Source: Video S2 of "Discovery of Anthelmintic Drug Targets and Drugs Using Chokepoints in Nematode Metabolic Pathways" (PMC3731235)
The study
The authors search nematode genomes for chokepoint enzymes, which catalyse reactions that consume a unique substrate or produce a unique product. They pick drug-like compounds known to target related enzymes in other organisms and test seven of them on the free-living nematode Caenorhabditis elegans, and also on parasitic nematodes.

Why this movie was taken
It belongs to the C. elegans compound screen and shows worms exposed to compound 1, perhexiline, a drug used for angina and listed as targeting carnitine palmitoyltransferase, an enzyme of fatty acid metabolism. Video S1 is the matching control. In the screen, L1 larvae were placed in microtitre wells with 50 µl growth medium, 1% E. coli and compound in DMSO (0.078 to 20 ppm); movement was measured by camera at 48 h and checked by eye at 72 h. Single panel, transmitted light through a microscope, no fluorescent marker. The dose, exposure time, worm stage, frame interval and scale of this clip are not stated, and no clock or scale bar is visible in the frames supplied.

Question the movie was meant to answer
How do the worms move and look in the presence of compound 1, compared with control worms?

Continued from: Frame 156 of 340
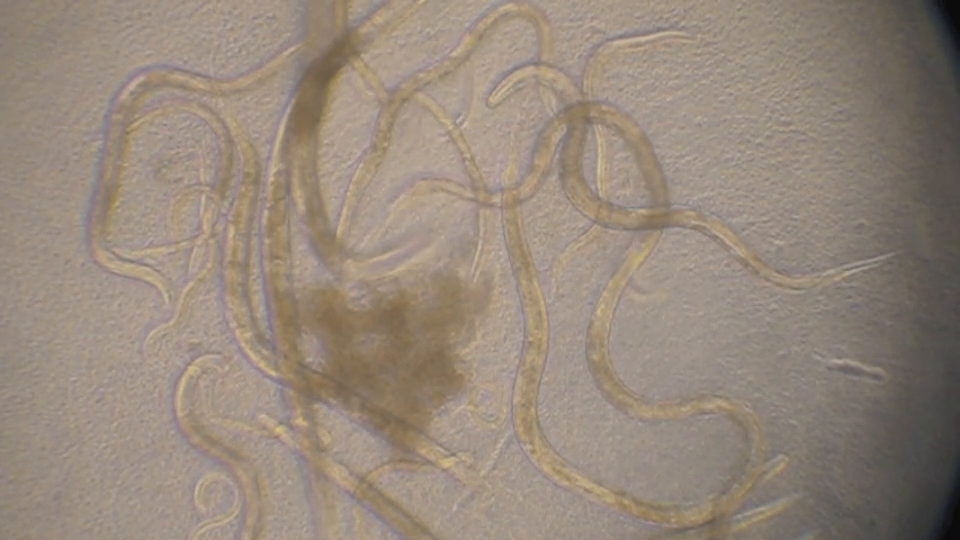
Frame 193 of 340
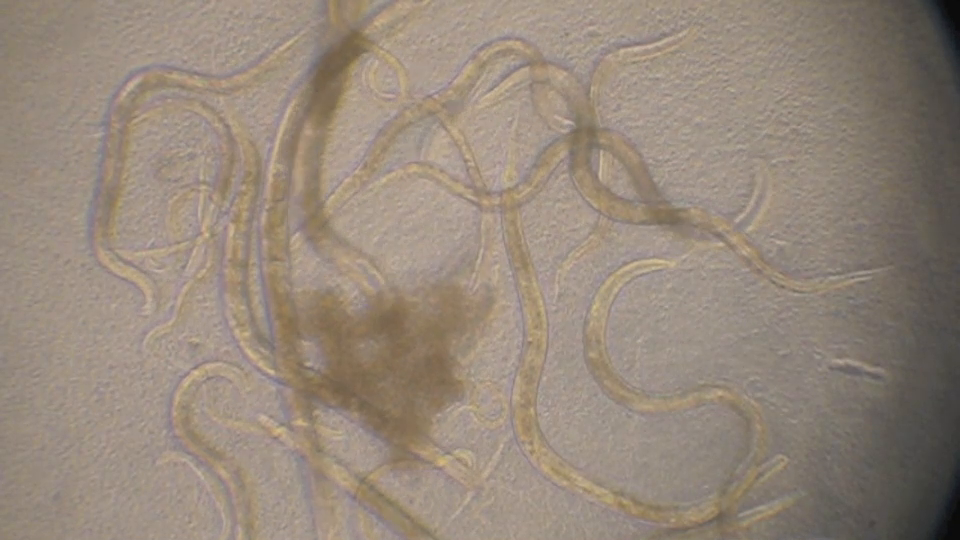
The thick worm drives its probable head through large swings while its body follows more slowly. The head curls up and back into a tight hook, partly opens, curls again, then quickly swings the opposite way until it points down into the clump as the U behind it opens. Inner-flank muscle probably shortens in two bouts before the other side takes over, consistent with foraging or with starting a new body bend. The hook forms well clear of the clump, so contact alone cannot explain it.

The S-shaped worm nearest the coil also bends: its upper limb, formerly running under the coil, curves away to show a free tapered end while the rest barely moves. Its long stillness was therefore not full paralysis.

The coiled worm swings its pale end out from under the coil, along the overlapping limb and up beyond it. It passed through this same posture about 120 frames earlier and has since extended, hooked, tucked under and re-emerged, so one slow bending cycle takes about 4 s at ordinary video rate. A small worm in the matching untreated film completes a cycle in about 15 frames. Size and entanglement differ, but this body bends far below a swimming pace. At lower left, the ringed worm uncurls.

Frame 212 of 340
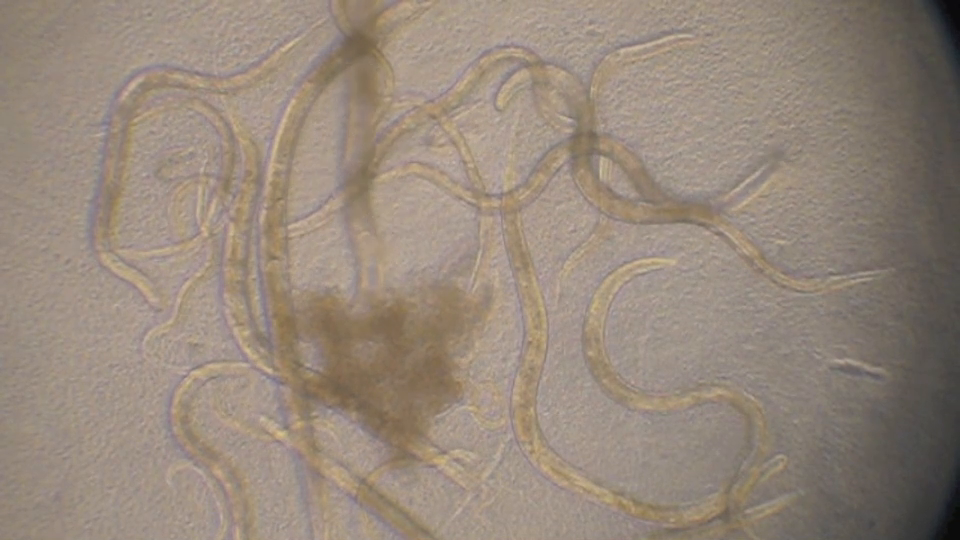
The thick worm is releasing the bend behind its probable head, so the muscle that had shortened along one flank is probably relaxing while the opposite side takes over. Its slanting front end swings steadily until it hangs nearly straight into the clump, and the dark body behind peels away from its neighbour. The end is blunt and paler than the gut-filled body, as expected where the pharynx lies ahead of the intestine, which supports calling it the head. At ordinary video rate this takes about 0.6 s, slower than the earlier tip flicks and consistent with a posture change or with feeding at the clump.

Smaller movements continue elsewhere. A tapered end under the upper arch tightens into a hook, the coiled worm's free end relaxes its upward curve and straightens out of focus, and the lower-left arched worm uncurls. The S-shaped worm that had freed its end now holds still, so it moves in bouts. Intermittent activity could be drug-induced or normal pausing; neither identifies CPT.

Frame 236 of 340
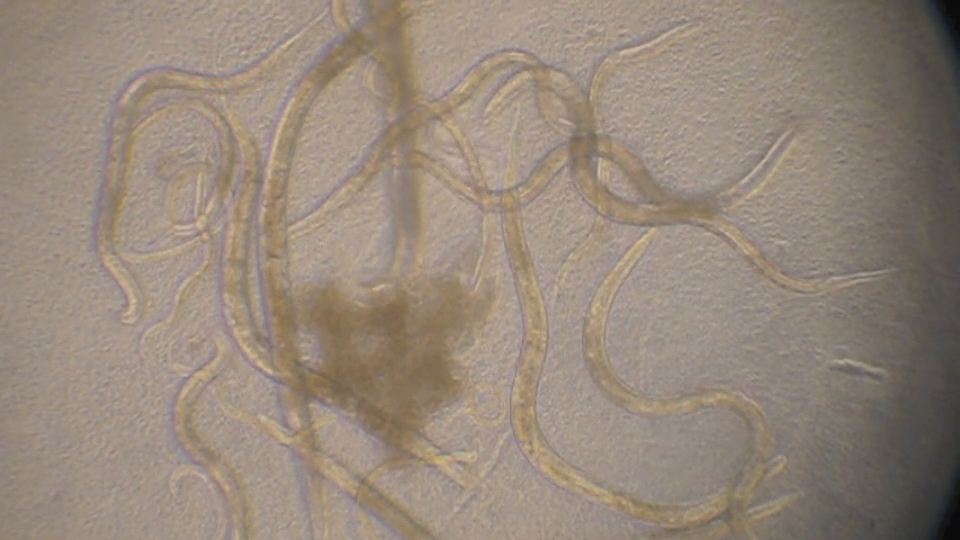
Motor drive is cycling through opposite muscle sides in the coiled worm's free end, the clearest near-complete oscillation so far. It dips, extends, hooks upward, then relaxes to a straight diagonal. At ordinary video rate this takes about 0.8 s, so contraction and release alternate quickly here, though slower than the roughly half-second of healthy thrashing and confined to one end.

The S-shaped worm that had paused resumes bending: its hooked free end opens steadily while the rest stays put, which supports activity in bouts. The hook under the upper arch also straightens, and the lower-left worm's end lifts off its neighbour late in the interval. Relaxation of the shortened side, with or without opposing contraction, would do this.

The thick worm shifts its hanging body sideways, then slows, keeping its probable head at the clump. Feeding is plausible, but no pharyngeal pumping can be resolved. Control of relaxation therefore persists in several worms. Pauses alone need not mean a drug effect, since wild-type worms in liquid also alternate swimming with minutes of quiescence (PMC2834598).

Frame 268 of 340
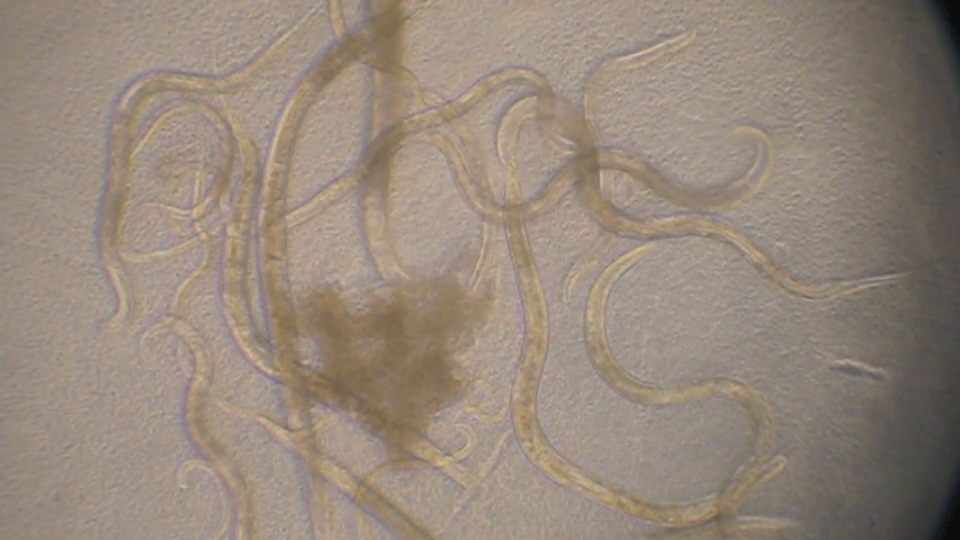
The coiled worm's free end goes through another full change of bending side, so its motor circuit is still alternating excitation between opposing muscles. The end first curves outward and over, holds that bend, straightens, then within the last few frames snaps into a hook the opposite way. At ordinary video rate that final swing takes about 0.2 s. The neighbouring limb also separates from it, so the bend may now reach further into the body, although the two worms could simply be sliding past each other.

The thick worm bows its hanging body outward while its probable head curves back into the clump, as sustained one-sided contraction there would do. Under the upper arch, the tapered end gradually tightens its hook, and the lower-left worm curls its end over. A small worm appears between the arch limbs, changes its curve and is lost from view, probably swimming through depth.

Brisk contraction argues against severe ATP shortage in these animals, but does not show whether CPT is inhibited.

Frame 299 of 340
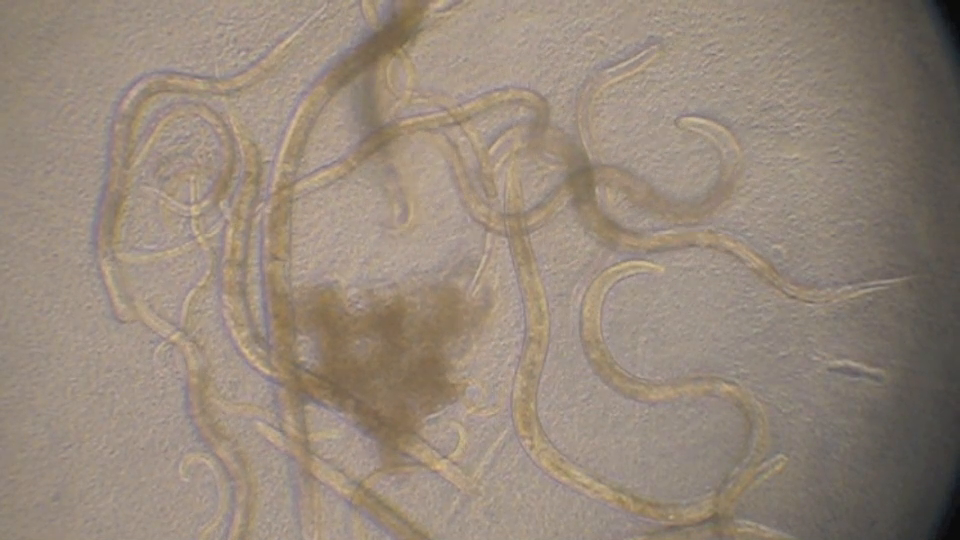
The thick worm lifts its probable head out of the bacterial clump, with contraction probably tilting the front of the body through depth. The hanging front end straightens and swings sideways, then appears to lose much of its length within a few frames, the tip fading out of focus while a short, dark, blurred end remains. That is too abrupt for steady backward travel, so tilting explains it better, although some backing cannot be excluded. Its tip keeps swinging from side to side and ends hooked, so the finer head muscles still alternate while it is lifted. If it had been feeding, that bout has been interrupted.

The coiled worm's hook tightens, briefly opens, then re-forms as a broader C, so the bend now involves more of the body. The lower-left worm curls its end over, then straightens it against its neighbour. Under the upper arch, a slender end slides along an adult's flank, and a thin looped worm is uncovered as the thick body moves aside.

The long S-shaped worm only tightens its free hook slightly. Vigour remains uneven among animals in the same drop.

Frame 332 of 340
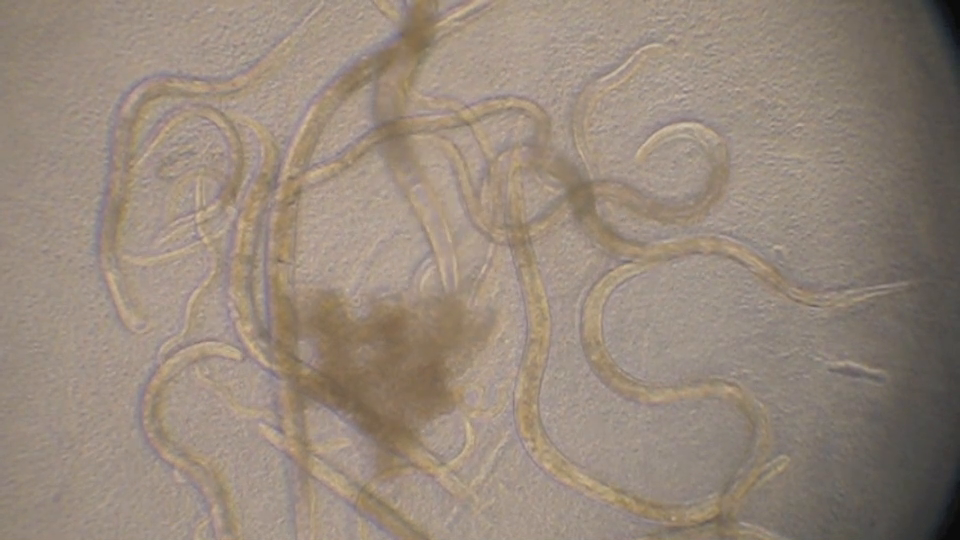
The thick worm returns its probable head to the bacterial clump, with motor drive alternating between muscle sides on the way. The hooked front end regains its length within a few frames, too quickly for crawling forward, as expected if the lifted body tilts back into the focal plane. It then sweeps more slowly against the S-shaped worm and swings back almost straight to the clump's edge.

At lower left, the worm carries its bend furthest yet. Its end lifts off the neighbour and hooks, then the body behind bows outward into a broad arch, as expected if muscle activation spreads along one flank. The coiled worm opens its C until its tip flexes slightly the other way, straightens it to a diagonal, then curls it almost into a ring, so contraction, release and recontraction still cycle. A small curved worm appears near the clump.

The other long bodies barely move. Motility is thus preserved but patchy, and nothing here separates a CPT effect from other causes.

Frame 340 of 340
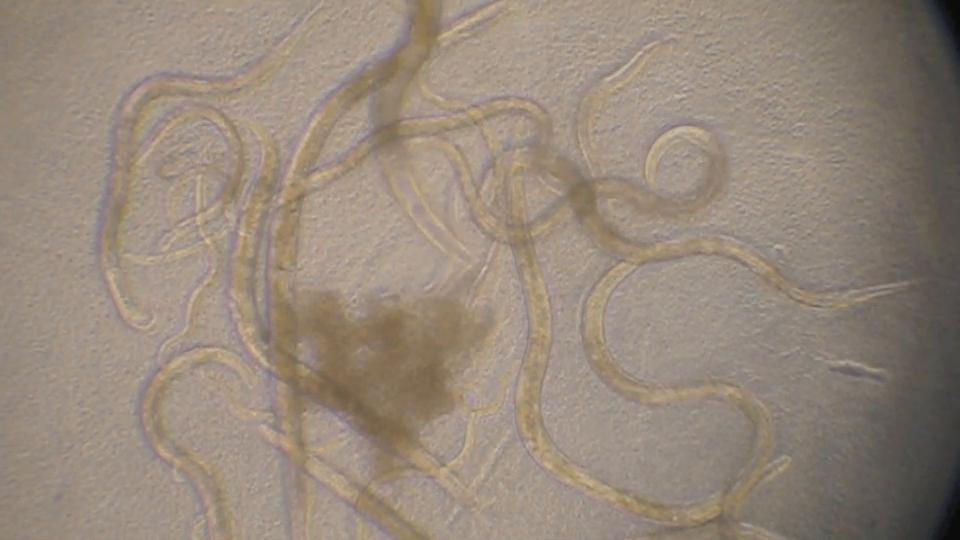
The thick worm swings its probable head off the bacterial clump, its muscle probably shortening on the flank facing the long S-shaped worm. The head stays at the clump's edge at first, bowing slightly, then sweeps quickly to a diagonal against that neighbour. Just before, a small worm arches up beside the head, crosses it and becomes a blur on the other side, probably swimming through depth. In other work, light touch to the side of the nose makes *C. elegans* pull its head away, so contact could have triggered the swing, but ordinary foraging would look the same.

The coiled worm steadily closes its near-ring through sustained one-sided contraction, and the lower-left worm curls its end down.

The S-shaped worms stay still. Across the clip, nerve and muscle remain responsive in large and small animals, but mostly in local bouts. Untreated worms in the matching film move far more: over four frames about ten times as much of their field changes, and many sweep through whole-body bends. Movement is therefore clearly lower here. Perhexiline could be the cause, but tangling at the bottom of the drop may contribute, and CPT inhibition is not shown.

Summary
Swimming in *C. elegans* needs motor neurons to excite muscle on one side and inhibit the other, cuticle and internal pressure to resist bending, and ATP from sources including fatty acids that CPT helps bring into mitochondria. Here that machinery worked, but mostly in local bouts. The thick arched worm hooked and uncurled its free end (20-46), reversed it (46-72), moved its bends slowly toward that end (72-156), flicked the end, probably its head (122-193), pushed it into the bacterial clump, lifted it out and returned it (193-340). The coiled worm swung its pale end out from under its coil (34-81), hooked and tucked it back (81-145), re-emerged (145-193), oscillated the end (212-268) and ended in a near-ring. The lower-left worm unrolled (1-20) and repeatedly re-curled. One S-shaped worm freed and bent an end (156-236); the long S-shaped bodies otherwise barely moved. No worm showed sustained thrashing.

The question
Largely answered for movement. Exposed worms are alive and motile and look grossly intact, with smooth outlines and no obvious shrinkage or rupture. But they move much less than the control worms (Video S1): over four frames about 2% of the worm field changes, against about 17% in the control and 12-14% with compounds 2 and 7, and the overall pattern of postures loses half its correlation in about 19 frames, against 2 in the control. Control worms include animals sweeping through whole-body bends, with a small worm completing a cycle in about 15 frames; here the coiled worm takes about 120 frames to repeat one posture. This fits reduced motility without paralysis. These are single clips, and more worms here lie tangled in one focal plane, though some control worms also rest in a tangle. Dose and exposure are unknown and equal frame rates are assumed, so neither perhexiline as sole cause nor CPT as target is established.

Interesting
First, ends flex quickly while bodies stay still or bend slowly (122-193, 212-268). Head control may persist when body drive is low, or the tangle may hold the bodies. I am confident of the pattern, less of the cause. Isolated worms with calcium reporters in head and body muscle, with and without drug, would test it.

Second, the thick worm's main bend closes on its probable head (72-172). Forward waves run head to tail and backward ones tail to head (PMC5780044), so this may be slow backing, perhaps avoidance, or only a drift of the body. Tracking curvature along free worms would decide.

Third, small worms lie among large ones, but the control shows this too, so mixed sizes are not evidence of drug stunting; they could be progeny or slower larvae. Staging synchronised worms and counting broods would show. Fat cannot be identified in these granular interiors; fat staining, oxygen consumption and CPT-deficient worms, compared with DMSO controls, could link fat use, movement and target. Perhexiline may also act apart from CPT (PMC10145508).

